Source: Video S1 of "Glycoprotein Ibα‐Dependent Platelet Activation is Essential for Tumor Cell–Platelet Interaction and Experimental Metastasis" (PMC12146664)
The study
The authors inject B16F10 mouse tumour cells into a vein of mice and ask what platelets, GPIbα and its cytoplasmic tail do in tumour cell-platelet interaction and lung metastasis. They compare wild-type mice with mice lacking the last 10 residues of GPIbα (10aa-/-).

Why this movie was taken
It is part of the live imaging of the lung around 5 min after injection, most likely in a wild-type mouse. It was filmed by spinning disk intravital microscopy. Red is the platelet (thrombus) signal; green is taken to be the GFP-labelled B16F10 cells, although the caption does not give the colours. The dim purple and whitish background signal and the white square are not explained. Single panel; the printed clock runs from about 1 min 35 s to 7 min 31 s; its zero point is not stated. Printed scale bar 10 µm.

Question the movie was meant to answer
How do the platelet and tumour cell signals behave, relative to each other, in the living lung during the minutes after tumour cell injection?

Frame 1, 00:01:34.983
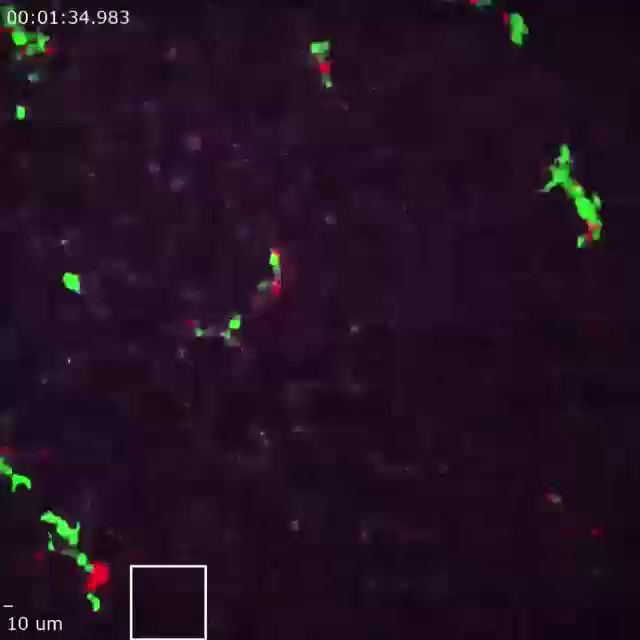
The scene is the microcirculation of a living mouse lung, the first capillary bed that melanoma cells reach after entering a vein. Each alveolus is wrapped in capillaries only a few micrometres wide. Blood cells deform to get through, but a B16F10 cell is much larger and tends to lodge. Platelets can bind arrested tumour cells, and in other work this cover shields them from shear and natural killer cells and supports metastasis. GPIbα, the platelet receptor for von Willebrand factor, signals through its cytoplasmic tail. The study asks whether that tail matters here; this movie, probably from a wild-type mouse, tests how platelets and tumour cells behave together.

Tumour cells are already in the lung vessels, and platelets have gathered at many of them. One isolated cell, about 20 µm across, has little platelet signal, whereas other tumour material forms branched, broken strings up to roughly 100 µm long, probably cells or fragments squeezed into vessels. Platelet signal sits at the ends and in the gaps of these strings, with the largest mass at the lower left. At this scale such patches must be aggregates rather than single platelets. One frame cannot show whether these cells are firmly arrested, or whether platelets arrived with them or afterwards.

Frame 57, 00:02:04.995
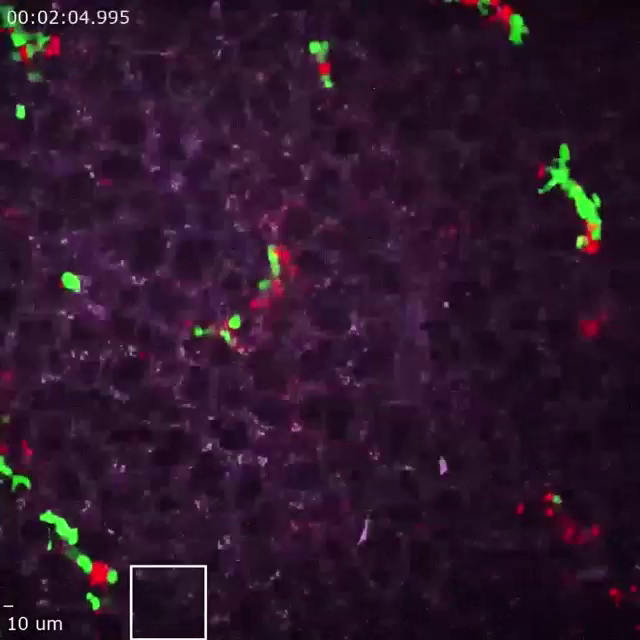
The tumour cells are firmly lodged on this timescale: over 30 s the branched strings and the isolated cell keep their places and outlines, while platelets build up around many of them. Platelet signal has grown beside the upper-right tumour cells, at the lower end of the long right-hand string and along the central one. Tissue brightness fluctuates, probably as breathing shifts the focal plane, but platelet area roughly doubles even between moments when the same tumour cells are fully in view, so focus alone is an unlikely cause. At these sites, then, many platelets join after arrest, probably captured from flowing blood, although the receptor responsible cannot be seen.

Recruitment is uneven. The isolated cell has only a trace at its edge, and the large lower-left mass has not grown. At the lower right, platelet patches spread around a tiny tumour fragment, and another patch has no visible tumour partner; its target may lie out of focus, or it may be a separate aggregate. The dark rounded spaces, about 40 µm wide, are probably alveoli.

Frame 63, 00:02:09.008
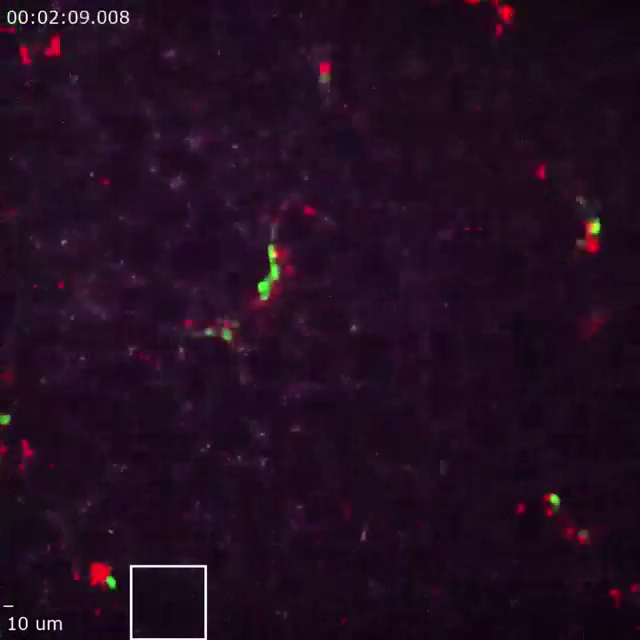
The platelet aggregates hold their places while most tumour cell signal beside them disappears, probably because the optical plane now cuts the vessels at another depth. The isolated cell, most of the long right-hand string and most of the lower-left string fade where they lie within about 2.5 s, without visible sliding. Cells in separate vessels would hardly detach or burst together. Nor is GFP detection simply lost, since the central string is brighter along its lower part and more tumour signal appears within the lower-right platelet patches, so platelets there probably surround tumour material previously out of plane.

Platelet patches persist where their tumour partners vanish, suggesting that aggregates extend through more of the vessel depth or occupy a different level. Specks of platelet signal even mark the isolated cell's edge. Release of some tumour cells cannot be excluded until this depth returns.

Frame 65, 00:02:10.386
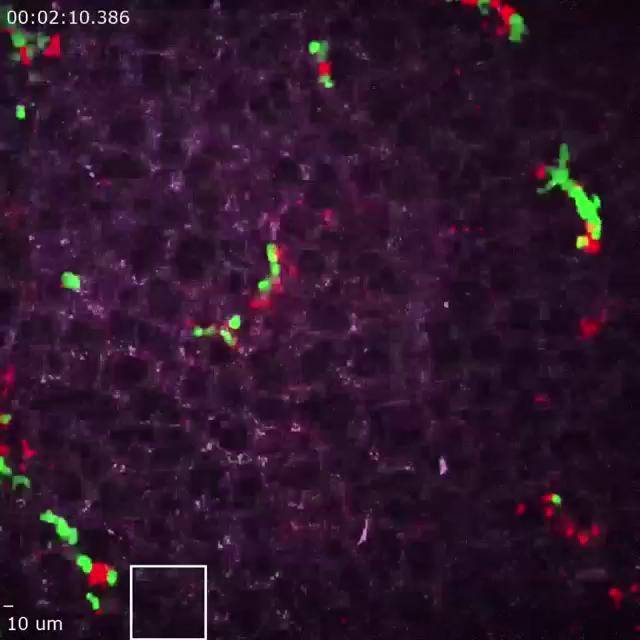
The tumour cells never left: within 1.4 s the isolated cell, the long right-hand string and the lower-left string are back in the same vessels. Cells that had been washed away could not re-lodge together in matching positions, so this settles the doubt left in the last note. These cells are still arrested, and breathing probably carried them out of the optical plane and back. The reverse change fits too, as tumour signal brought in by the other depth, within the lower-right platelet patches and low on the central string, now weakens.

The right-hand string again forks at its upper end, as expected if soft cells or their processes are pushed into branching capillaries. Platelets cap its lower end, where the two signals partly overlap, suggesting close contact or stacking in depth. The larger platelet aggregates barely change, while the specks beside the isolated cell are gone, so its platelet contact may be sparse, brief or at another depth. Platelet growth is best judged between frames at matching depth.

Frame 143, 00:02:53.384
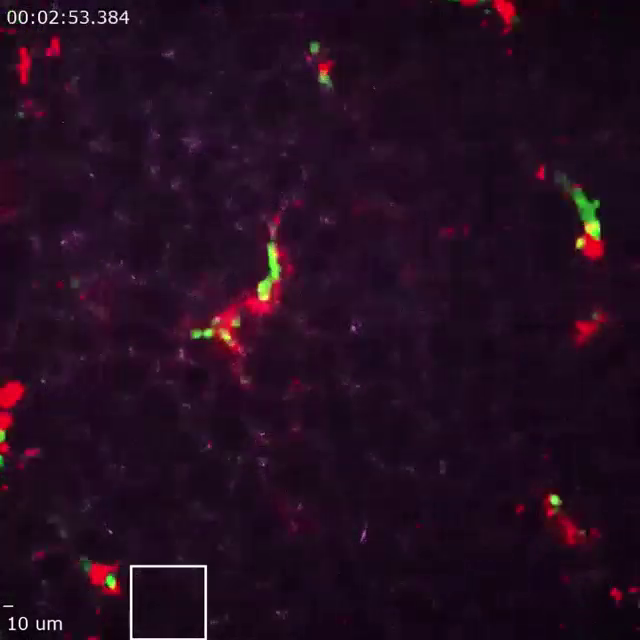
Platelets are extending aggregates along the occupied vessels, and one clump has just broken loose. At the left edge, a platelet patch grew several-fold in place from 2:16 to 2:50. At 2:52 it had shifted, and it now lies nearly 20 µm along, still compact, moving toward the platelets beside the next tumour piece. The surrounding tissue stays put, so the clump is sliding in its vessel; probably its growth raised the drag until its attachments failed.

Growth is widespread: in the central cluster platelets fill the gap between the long string and the small fork, so two tumour pieces share one aggregate, and the lower-right and right-hand patches have enlarged too. Platelet area has more than doubled since 2:10 with the same tumour cells in view. Activated platelets probably recruit others through ADP, thromboxane and thrombin, though none is measured here.

The isolated cell fades and returns with depth. Platelets touched its tip from about 2:27 to 2:40 but did not stay. Whether any vessel is blocked cannot be told without a flow marker.

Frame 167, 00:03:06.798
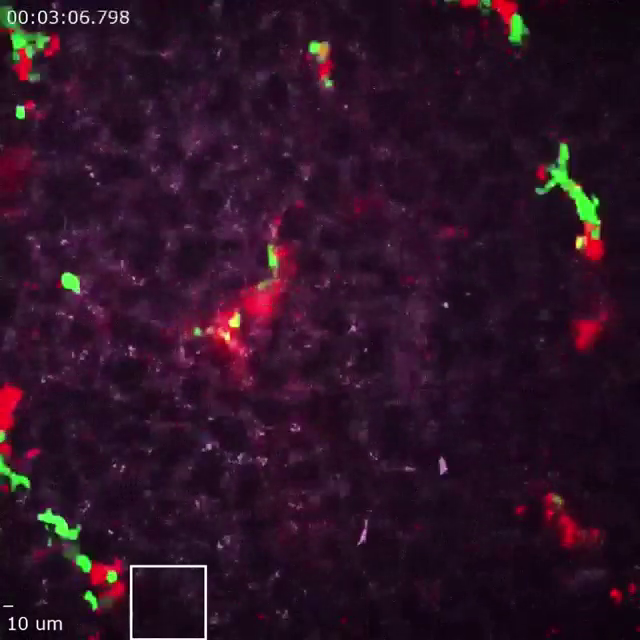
The loose left-edge clump has lodged. By 2:55 it met the platelets beside the neighbouring tumour piece, and the two have formed one block ever since, at both depths. The whole slide covered about 25 µm in roughly 4 s. This mass therefore gained size by catching a ready-made clump as well as by local capture of platelets.

The tumour cells are still held about 90 s into the movie. The isolated cell, the full forked right-hand string and the lower-left string reappear in their old vessels, so their dimming was not clearance. They fade and return within seconds while the central string does the reverse, so these cells lie at different depths and breathing probably moves them through the optical plane in turn.

The central platelet aggregate links the tumour pieces at both depths, although part of its present breadth may be out-of-focus signal. The lower-left mass is also enlarging around its tumour spot. The isolated cell carries only a speck of platelets: arrest alone has not been enough to build a large aggregate there.

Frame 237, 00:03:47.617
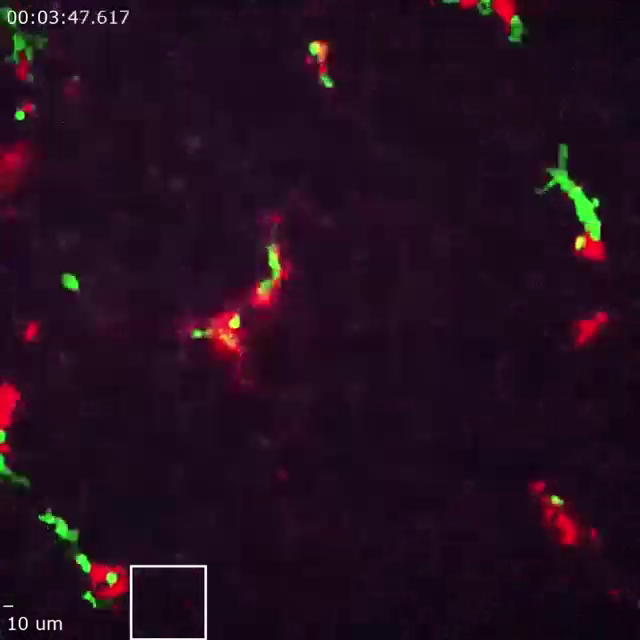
Platelets have started a new aggregate in a vessel with no visible tumour cell. The patch lies roughly 60 µm from the isolated cell and is about 15 µm across. Only a faint speck flickered there before 3:20; from 3:24 it persists and thickens, at depths where that cell is in view and where it is not, so local build-up fits better than focus alone. Its target may be a tumour fragment out of plane, but activated platelets or altered flow could also be responsible. The isolated cell itself still lacks a platelet cover.

Other sites grow too. A diffuse platelet mass, probably lying above or below the plane, has brightened farther up the left edge since about 3:07. The lower-left mass has grown by about two fifths and the lower-right aggregate by half since then.

The arrested tumour cells hold their places through repeated depth shifts. Between the two central tumour pieces the platelet bridge looks thin at this depth, with little net gain, so growth has moved mainly to other sites.

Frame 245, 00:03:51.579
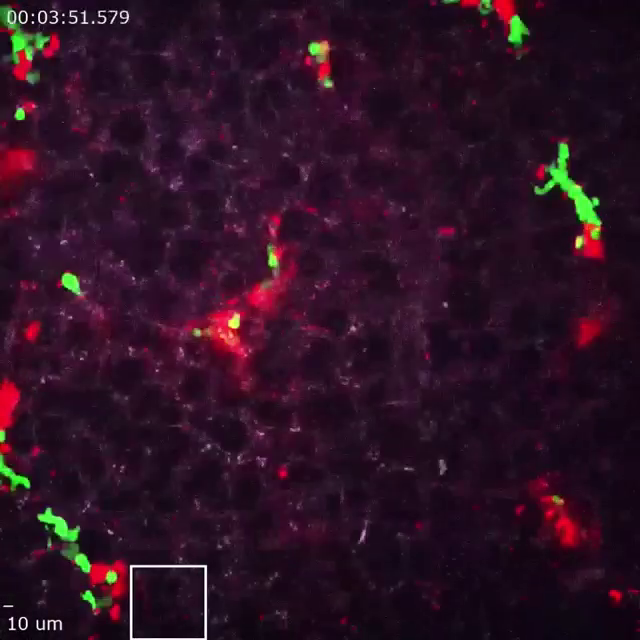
Both the arrested tumour cells and the main platelet aggregates stay put through another breath-like change in depth. The isolated cell vanishes, and the left-hand strings and upper right-hand fork largely fade, within about 1.3 s; by 3:51 all are back in their old vessels. The newer platelet patch near the isolated cell persists throughout and is slightly larger, so it is held there for now and still growing, while the cell itself lacks a clear platelet cover.

A small platelet cluster shows again at the right-hand string's upper fork. It has been there since about 1:52 and was only out of view at 3:47, so these are bound platelets revealed by depth rather than fresh captures; the same may hold for platelets beside the upper-left tumour pieces. The central bridge looks broad and blurred again, too quickly to indicate regrowth, so part of its apparent thickness is out-of-focus signal. Scattered specks of platelet signal across the alveolar mesh may be single platelets or tiny clumps; whether they are flowing or stuck is unclear.

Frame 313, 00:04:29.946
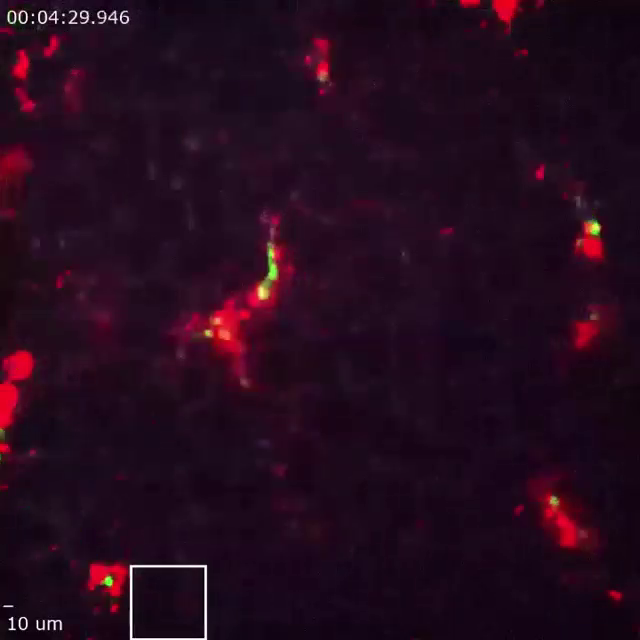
The platelet aggregate near the isolated tumour cell has broken loose, slid along its vessel and lodged against the left-edge platelet mass. It first grew about 2.5-fold where it sat, from 3:48 to 4:12. At 4:14 it was caught part-way, stretched and about 20 µm along; by 4:16 it lay about 30 µm from its start, where it has remained. The same mass gained its earlier clump in the same way, so thrombi in this vessel enlarge by catching mobile aggregates as well as single platelets. Growth probably raised the drag until the attachments failed.

A small spot of tumour signal sat at the clump's edge at 4:12, before it moved, at its trailing side at 4:14, and inside it again at 4:16 and 4:23. A tumour fragment therefore probably travelled with these platelets, so the clump was not free of tumour material.

The current loss of the isolated cell and the outer strings is the familiar depth shift, since all were in place at 4:23. The isolated cell still lacked a platelet cover then.

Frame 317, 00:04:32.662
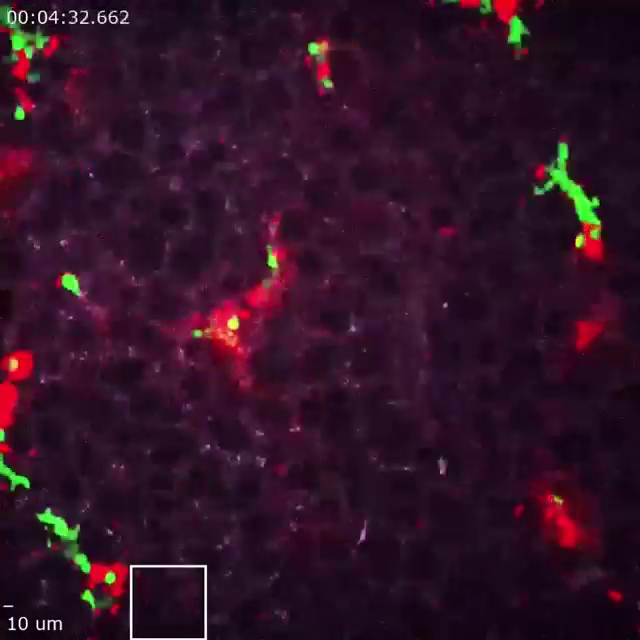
The tumour cells are still arrested, and this interval of under 3 s adds no clear growth. The isolated cell, the forked right-hand string and the lower-left string return to their vessels, still partly dim at 4:31 and full by 4:32, while the central string does the opposite and shortens. This staged exchange fits tissue sliding through the optical plane with a breath, not cells spreading or retracting.

The tumour spot in the relocated left-edge clump reappears in both frames, so that fragment was hidden by depth, not lost, and it is still held with the platelets it probably travelled with. The small platelet cluster at the right-hand string's upper fork persists at both depths, as it has for most of the movie, which favours stable adhesion over a passing clump. The isolated cell still carries only a small platelet patch at its edge.

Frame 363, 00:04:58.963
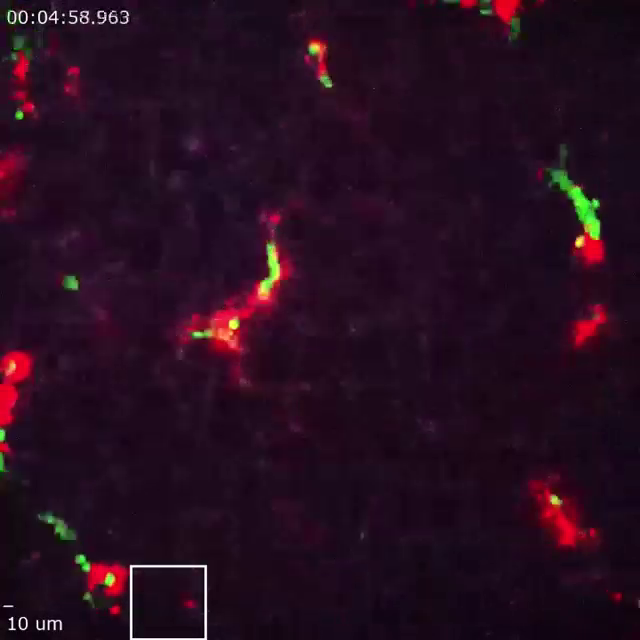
Platelets begin to collect on one face of the isolated tumour cell. Small patches at 4:42 become a crescent from 4:46 to 4:53, wrapping the rounded end away from its tapered tail. At 4:57 and now little of it shows, though the cell is still visible, so the hold may be weak or the crescent may lie at another depth.

Elsewhere growth is slow but has not stopped: total platelet area rises by about 8%, mostly in the lower-right aggregate and around the upper-left and right-hand tumour cells. A platelet speck about 10 µm wide also comes and goes inside the boxed area. The isolated cell and outer strings dim at 4:42, are back by 4:46, and dim again now, while the central string lengthens in turn, so none of this is clearance or spreading.

The clump that relocated to the left edge has kept its place and its tumour spot for about 40 s, so it is probably wedged or firmly bound there. The central platelet aggregate still links the two tumour pieces at both depths, although its true width remains unclear.

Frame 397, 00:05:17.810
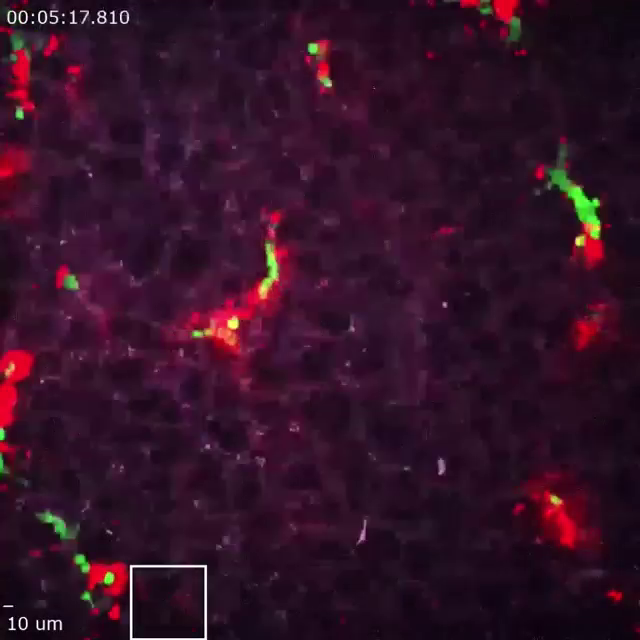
The isolated tumour cell is now keeping a platelet cap on one side. The crescent that had nearly gone at 4:58 is back at 5:02, extends beyond the cell's rounded end at 5:09, and stays at 5:15 although the cell is dim; it is now about 15 µm across, nearly the size of the visible cell. The patch also holds its place at 5:11, when the cell itself drops out of the optical plane. Capture of platelets onto one face is therefore likely, although some of the current size may come from depth, since platelet specks also brighten across the mesh. Recruitment here is slow and one-sided compared with the other arrested cells.

Elsewhere platelets around the upper-left tumour cells continue to increase, while most other aggregates change little. Tumour strings brighten and fade with breathing but keep their vessels, and the relocated left-edge clump, the upper-fork cluster and the central bridge persist. The patch below the right-hand string is unchanged apart from brief dimming.

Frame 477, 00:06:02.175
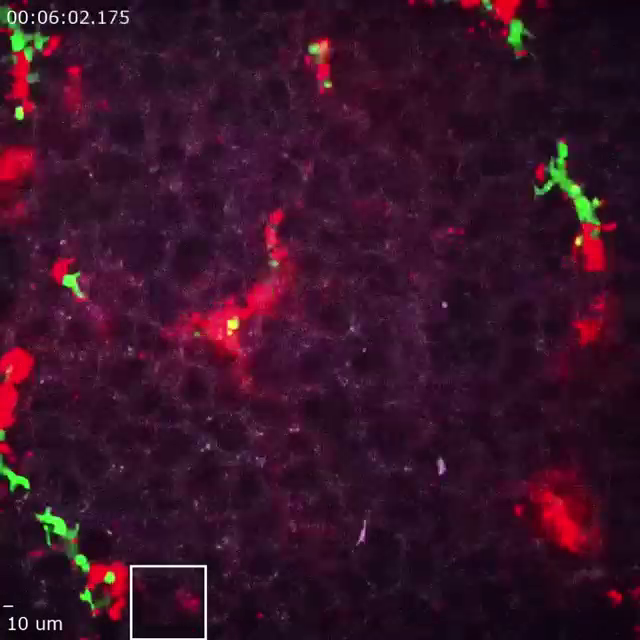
Platelets hold a persistent cap on one face of the isolated tumour cell, and the cell itself is changing shape. It was a smooth teardrop until about 5:44; from 5:47 a short side arm projects beside the cap, and the forked outline persists through depth shifts to 6:02. The cell may be pushed into a branching capillary, or may be extending a process or losing material; the movie cannot separate these. The cap remains at 5:55, when the cell drops out of plane, and is broader at 6:02, so slow one-sided capture is now well supported.

Inside the boxed area, the earlier platelet speck enlarges from about 5:41 to nearly 20 µm by 5:59, with no visible tumour partner; it dims at 6:02, probably with depth. Growth has picked up elsewhere too: since 5:18 the lower-right aggregate has gained about 40% and the diffuse mass high on the left edge more than half.

The other tumour cells stay arrested, and the central string's loss, return and loss is again depth. The left-edge clump also holds.

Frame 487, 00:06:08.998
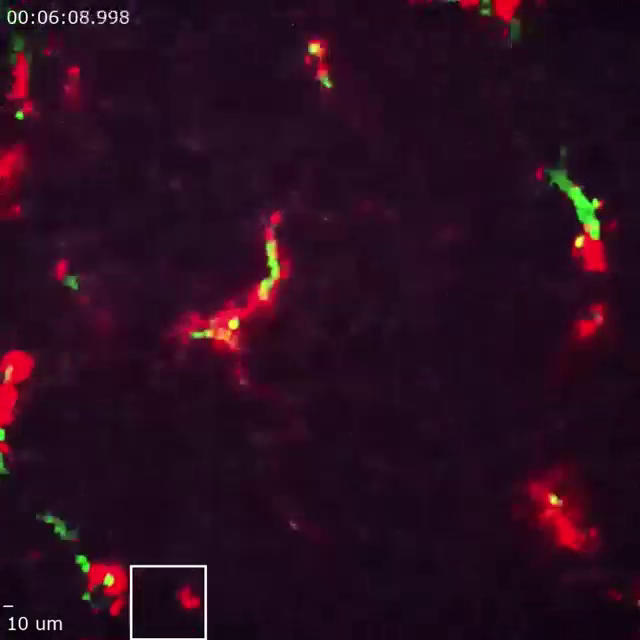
The new aggregate inside the boxed area keeps gaining platelets. It dims at 6:02, but by 6:04 it is a compact, lobed clump about 20 µm across, larger than when it was last sharp at 5:59, and it is larger still at 6:07, when the isolated tumour cell and right-hand fork are in view much as at 6:02. It remains sharp now that both have faded. Local capture of platelets is therefore likely, although breathing changes its sharpness within a second or two. The aggregate shows no tumour signal at either depth, so it may be a separate thrombus or enclose an out-of-plane fragment.

The central tumour string and the spot inside the lower-right platelet mass reappear as the outer cells dim, the usual depth exchange. These tumour pieces are still embedded in platelets rather than cleared. The isolated cell's platelet cap looks smaller as that cell fades, which is probably also depth rather than platelet loss.

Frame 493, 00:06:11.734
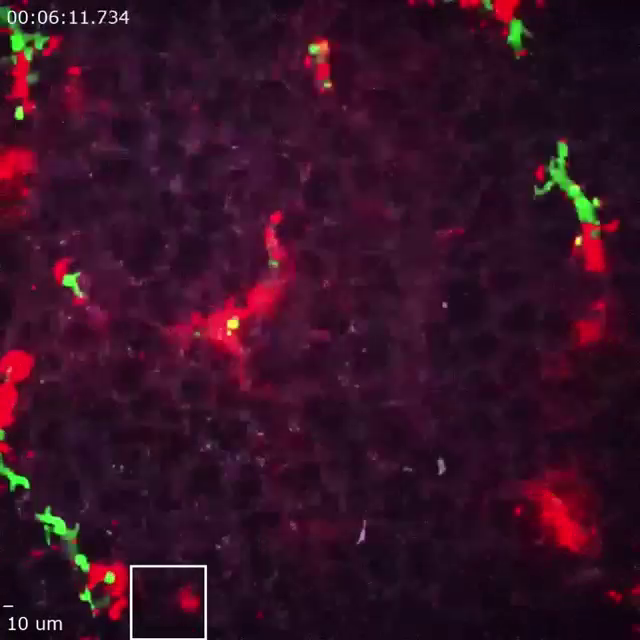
The tumour cells stay wedged in their vessels through another breath-like depth shift. The isolated cell and most of the right-hand string drop out at 6:10 and return by 6:11, while the central string remains at 6:10 and is mostly gone at 6:11. Neither release nor crawling could reverse so quickly in the same positions.

Platelets still cap one face of the isolated cell even when the cell itself is out of plane, and the cap is again broad now, so its apparent shrinkage was depth. A small platelet patch also touches the cell's opposite tip at both moments, as it did at 6:02, so platelets may be starting to hold there too.

The boxed aggregate dims sharply at 6:10 and is back by 6:11, less intense than at 6:08 but covering about the same area, and about three times the area it showed at 6:02 in a similar view. Its dimming therefore follows depth, while its size supports real gain over these seconds. No tumour partner is visible.

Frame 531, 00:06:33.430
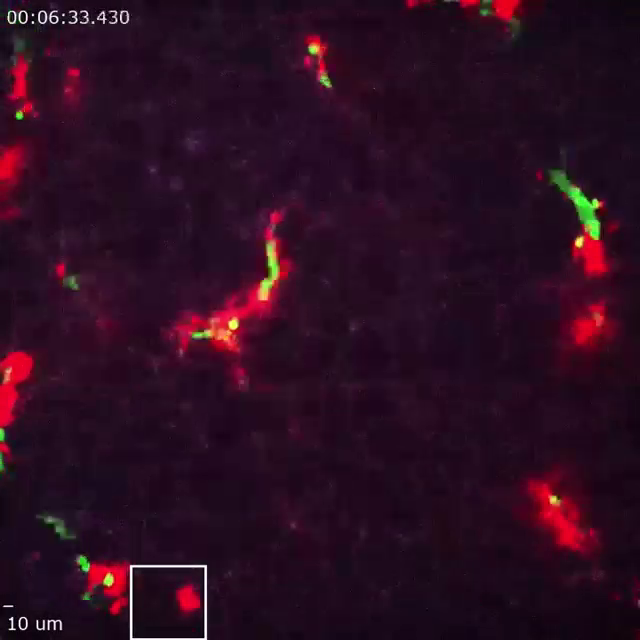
The platelet aggregate below the right-hand string has begun to swell. Its area was steady for nearly two minutes, starts to rise at about 6:21 and has more than doubled by now, at several depths, spreading as a broad halo around the old core. Rapid platelet capture fits, although arrival of a clump from another depth is possible. A pale spot, probably a tumour fragment, shows within it at 6:25 and again now, both times with the outer cells dimmed, so missing tumour signal elsewhere is weak evidence of tumour-independent clotting.

The boxed aggregate is compact, still has no visible partner, and has grown by more than half since 6:11. The isolated cell and fork fade and return with breathing, while the central string persists between its platelets. The isolated cell's cap remains even at 6:18, when the cell is almost invisible, supporting stable one-sided adhesion.

